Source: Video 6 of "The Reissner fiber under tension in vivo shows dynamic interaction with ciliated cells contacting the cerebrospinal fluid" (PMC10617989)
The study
The authors image the central canal of the spinal cord in living 3-day-old zebrafish larvae. The Reissner fiber is a thin acellular thread lying in the canal's fluid. They cut it with a pulsed laser and examine the fiber, nearby cilia and cerebrospinal fluid-contacting neurons (CSF-cNs), which are sensory neurons lining the canal.

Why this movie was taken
It is the "after ablation" recording; Video 5 is the "before" one. The larva is paralyzed and carries sspo-GFP (labels the fiber), pkd2l1:tagRFP (labels CSF-cNs) and pkd2l1:GCaMP5G (calcium sensor in CSF-cNs, brighter when calcium rises). The fiber was cut with an 800 nm two-photon laser; imaging was at 920 nm. Single side-view panel, rostral left, dorsal top. The display is grayscale and appears inverted (darker = more signal); the channel shown is not stated. Recorded at 3-4 Hz; the caption says 75 s, but the printed clock runs from 0 to 1 min 26 s. Scale bar 20 µm.

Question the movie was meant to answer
What spontaneous calcium activity, if any, do CSF-cNs show after the fiber has been cut, in which cells and how often?

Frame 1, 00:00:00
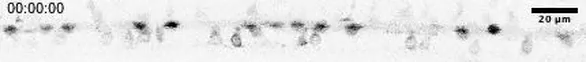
CSF-cNs are GABAergic sensory neurons lining the central canal, each sending an apical extension with a cilium and microvilli into the cerebrospinal fluid. Earlier work showed that they need the channel Pkd2l1 to respond to spinal bending and that an intact Reissner fiber supports this mechanosensitivity. The fiber, built of SCO-spondin, normally runs through the canal under tension close to these apical endings. Here it has been cut and paralysis has removed muscle contraction, so the recording asks whether the neurons still generate spontaneous calcium signals without an intact fiber.

The CSF-cNs remain as a row of strongly labelled compact structures, most likely apical extensions at the canal's ventral border. Several paler, ring-like bodies lie just ventral to them and are probably somata, with the indicator largely excluded from the nucleus. Signal differs greatly between cells, but a single frame cannot separate high calcium from high expression or better focus. Of two neighbouring endings near the rostral end, the caudal one is moderate and the rostral one weak, a starting level for later comparison.

No continuous fiber spans the canal. In the recording of the same stretch before the cut, the fiber is an unbroken strong line at the level of these endings, so the display includes the GFP-range signal (sspo-GFP and GCaMP together) and the missing line fits a fiber that has been cut and has left this region.

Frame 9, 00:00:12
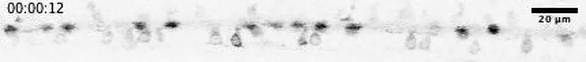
Two CSF-cN somata show brief calcium rises in these first seconds, so spontaneous activity can persist after the fiber is cut. In the rostral cluster, a faint soma just ventral and rostral to a strongly labelled apical ending climbs from the first frame, reaches about twice its starting GCaMP signal near 4 s, and is back near that level by 10-12 s. A second soma, in the middle of the row beside a ring-like soma, rises from about 3 s, peaks at 7-9 s at nearly half above its starting signal, most strongly at its ventral end, and has fallen back by 12 s. Its slender apical stalk brightens a little too. Neither rise is shared by the nearest soma, and the two peaks differ in time, which argues against a field-wide brightness change, although small local focus shifts remain possible.

The most strongly labelled soma in the row also gains signal in the first 2 s, holds it to about 7 s, then declines. One narrow soma beside the rostral cluster loses about half its signal by 9 s, perhaps the tail of an earlier event.

Muscle movement is excluded as the trigger, but flow driven by motile cilia is not: in paralyzed embryos, CSF-cN activity was nearly abolished when cilia motility was impaired (PMC6143598). In the same work one Pkd2l1 opening could depolarize these high-resistance neurons enough to fire them; voltage-gated calcium entry could then fill the soma, but this movie cannot show that route. Nothing resembles a synchronized response along the canal.

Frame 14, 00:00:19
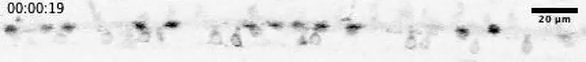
One CSF-cN apical ending near the rostral end produces a brief, clear rise, while the population as a whole shows no coordinated activity. This weakly labelled ending is flat until 10-12 s, gains about half its GCaMP signal by 15 s and has given most of it back by 19 s; the ending just caudal to it does not follow. A faint soma just ventral to the pair strengthens slightly over the same seconds, so it may be the same cell. A rise and fall of this speed suits a small calcium entry, perhaps through Pkd2l1, which is concentrated in the apical extension. The ending's outline shifts a little between frames, so focus is not fully excluded.

At 18-19 s an ending in the middle cluster strengthens by about a third, with the endings on either side not rising with it; whether it falls again is still to be seen. The mid-row soma that peaked at 7-9 s has a smaller shoulder at 13-16 s and then drops. The most strongly labelled soma continues its slow decline rather than holding a constant level.

Activity after the cut therefore looks sparse and confined to single cells or single endings.

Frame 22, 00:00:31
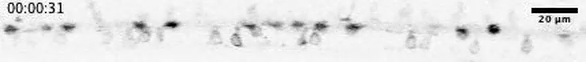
One middle-cluster apical ending completes a brief rise: having strengthened at 18-19 s, it fades through 20-22 s, is clearly weaker at 23-25 s and begins to regain signal by 29-31 s. Neighbouring endings do not follow this fall and partial recovery, so it is not general bleaching. Calcium entering and then being cleared by pumps and exchangers would look like this, though a local focus shift would be similar.

Among the somata, the best candidate is the narrow one beside the rostral cluster, just ventral and rostral to a strongly labelled ending. It is clearly stronger at 23-26 s, most at 25 s, and falls back by 28 s. It flickers a good deal, and the ending above it had also strengthened since about 13 s, so either a small calcium signal in one cell or a slight shift of that cell through focus is possible.

The weak rostral ending drifts lower after 20 s, while its caudal neighbour stays strong, so its earlier rise is not repeated here. The most strongly labelled soma has settled after its decline. No activity spreads along the row, and the low rate probably reflects few openings large enough for GCaMP5G to report.

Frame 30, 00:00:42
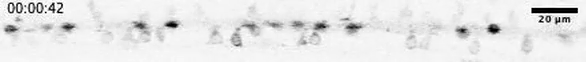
The middle-cluster ending that dimmed at 23 s regains its signal: it is strong again by 32 s, holds most of that to about 39 s, then drops by about a quarter at 41-42 s. The endings on either side do not share the rise and fall, so this one ending has now strengthened and faded twice. Repeated calcium entry into a single apical extension could do this; so could the extension moving in and out of the focal plane in a canal that has lost its fiber.

No soma shows a large transient. The narrow soma beside the rostral cluster is moderately raised at 32-35 s and lower by 38 s, and the most caudal cell shows a similar small rise near 33-36 s that is gone by 41 s. Both are weak candidates. The weak rostral ending is slightly fainter by 42 s, and the most strongly labelled soma changes little.

The quiet does not mean the channels are shut: isolated Pkd2l1 openings could depolarize a cell without admitting enough calcium for GCaMP5G to report. In embryos lacking the fiber, spontaneous calcium signals in ventral CSF-cNs were reduced although Pkd2l1 openings resembled those of controls (PMC7591253), so sparse calcium signalling could fit the cut without silent channels. Paralysis also removes movement-driven input.

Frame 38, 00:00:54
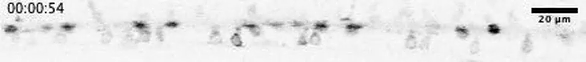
One strongly labelled CSF-cN ending in the rostral half of the row loses GCaMP signal progressively: it is strong until 42 s, weaker at 44 s, and keeps falling to about three quarters of its 42 s level by 54 s. A decline over some 12 s, from a level held since about 18 s, does not look like the decay of a brief transient. A slow fall in resting calcium or a small focus drift fits better. The faint body just ventral and rostral, possibly its soma, only flickers.

The next ending rostrally dips at 44 s and is stronger again by 48 s. These opposite changes rule out uniform bleaching, but a slight tilt could produce them.

The weak ending near the rostral end, which rose at 15 s, gives a second, smaller rise: it gains about a quarter of its signal at 46-47 s and is back to its earlier level by 49-50 s, while its caudal neighbour stays level. That would be a brief calcium entry in the same ending, although one frame carries most of it. Somata show no clear transient, so activity still looks sparse and uncoordinated.

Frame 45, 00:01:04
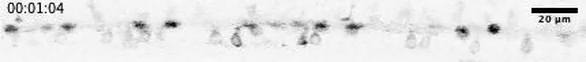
The mid-row CSF-cN that peaked at 7-9 s now shows a second calcium rise. Its soma is moderate at 54 s, weaker at 58 s and only flickers until 62 s, then jumps within one frame at 64 s to the same peak level as before, again most strongly at its ventral end and more weakly along the stalk toward the canal. The ring-like soma beside it and the apical ending above stay near their earlier levels, so the rise is confined to one cell. Such an abrupt onset suits depolarization or a spike admitting calcium, possibly after a Pkd2l1 opening. The ventral bias may reflect calcium entering near the axon-bearing pole, or simply more cytoplasm there. A repeat in the same cell with the same distribution makes a chance focus shift less likely, though its decay is still to come.

In the rostral half, the ending that faded after 42 s reaches its lowest level near 57 s and then strengthens again, while its rostral neighbour weakens only in the last 2-3 s. Slow swings of this kind suit a slight tilt or focus drift at least as well as changing resting calcium.

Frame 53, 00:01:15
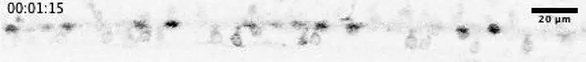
The mid-row CSF-cN that brightened at 64 s now loses its signal again, which completes a brief rise and fall and strengthens the case for a spontaneous calcium transient. Its soma is still raised at 65 s, especially ventrally, then is clearly paler by 68 s and flickers between that level and slightly above it through 75 s. The ring-like soma beside it does not follow. A decay over a few seconds fits calcium being pumped out and buffered after a short entry, as GCaMP5G would report it, though a very local focus shift is not fully excluded.

A second, slower candidate appears in the caudal half: the rostral soma of a faint pair gains about half its signal between 64 s and 71 s, then loses most of it by 75 s, while the other soma of the pair stays flat. The rise is gradual and only takes the cell slightly above the level it had in the first half minute, so it is weaker evidence than the mid-row event. The ring-like soma further caudal is slightly stronger at 68-71 s, barely beyond its flicker.

The swinging ending in the rostral half peaks near 68 s and then eases slightly. After the cut, activity remains rare: three clear somatic transients in 75 s, two of them in the same cell, with no sign of spread between neighbours.

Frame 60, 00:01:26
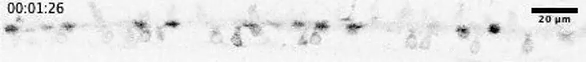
The CSF-cNs end the recording without another convincing calcium transient. The strongly labelled ending in the rostral half, probably the one that dimmed and recovered earlier, weakens between 77 s and 84 s, while the faint soma just ventral and rostral to it becomes slightly more distinct from about 78 s. Calcium clearing from the ending while a little enters the soma is possible, but such slow, opposite changes more likely reflect a small focus shift between the two compartments.

The mid-row soma that produced the transient near 64 s only flickers and does not fire again, and its ring-like neighbour stays steady.

Over 86 s, then, the neurons show three clear somatic transients: one in a rostral-cluster soma at about 4 s, and two in the mid-row soma at 7-9 s and 64 s. Weaker candidates include two brief rises in one rostral ending and two in a middle-cluster ending. Activity without muscle movement therefore persists after the cut, but it is sparse and uncoordinated, and cilia-driven flow remains a possible trigger.

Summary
CSF-cNs line the central canal and extend ciliated apical endings into its fluid. Earlier work indicates that Pkd2l1 and an intact Reissner fiber support their response to spinal bending. Here the fiber was cut and muscle paralyzed, so signals should not come from muscle movement, though flow from beating cilia may remain. The fiber, an unbroken line in the recording before the cut, is absent.

The population was mostly quiet. A faint soma in the rostral cluster doubled its signal by 4 s and recovered by 10-12 s. A mid-row soma rose twice to the same peak, at 7-9 s and abruptly at 64 s, falling within a few seconds each time, while the soma beside it did not follow. One weak rostral ending gained about half its signal at 15 s and a smaller amount at 46-47 s. One middle-cluster ending strengthened at 19 s and again at 32-39 s. Two other rostral endings swung slowly over tens of seconds, which suggests focus drift at least as much as calcium.

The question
After the cut, CSF-cNs show sparse, uncoordinated activity: three clear somatic transients in 86 s, in two cells. Weaker somatic candidates are a narrow soma beside the rostral cluster (25 s), a caudal-half soma (71 s) and the most caudal cell, which is already high at 0 s and fades by 16-19 s.

The recording before the cut shows the same cells, so a rough comparison is possible. Among 15 matched somata, rises of at least 50% lasting two or more frames number 12 in 6 cells before and 4 in 3 cells after; the sharp 64 s event is too brief for this criterion. Rises of at least 80% lasting as long occur in four cells before and one after. Fewer and smaller somatic transients after the cut fit reduced activity, and agree with embryos that lack the fiber, whose ventral CSF-cNs have weaker spontaneous calcium signals (PMC7591253). But this is one field, with different display scaling and perhaps a slightly different plane, and laser damage or bleaching could contribute, so it does not prove that losing the fiber is the cause.

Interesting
1. The apical endings are often more strongly labelled than the somata, yet the clearest rises are somatic. Endings may hold high resting calcium or more indicator, while spikes load somata; other work finds functional PKD2L1 segregated to the apical process, which lacks active sodium conductances (PMC13623376). Low confidence, as residual sspo-GFP on the endings could contribute. Test: ratio GCaMP to tagRFP at both sites, with voltage-gated calcium channels blocked.

2. One middle-cluster ending strengthens twice in the first 40 s and then fades to about half its starting signal by 86 s, while several others change little. The same ending also brightened and faded before the cut, peaking near 57 s, so part of its variation is probably calcium. Its later fading could be falling resting calcium or movement in a canal without its fiber. High confidence in the fading, low in the cause. Test: fast volumetric imaging with a calcium-independent membrane marker.

3. Faint bodies lie dorsal to the row of endings, and before the cut they are more distinct, dorsal to the fiber. They may be dorsolateral CSF-cNs, a population known from other work and less active than the ventral one in embryos (PMC7591253). Moderate confidence. Test: image in three dimensions with subtype markers, then compare both populations before and after cutting.

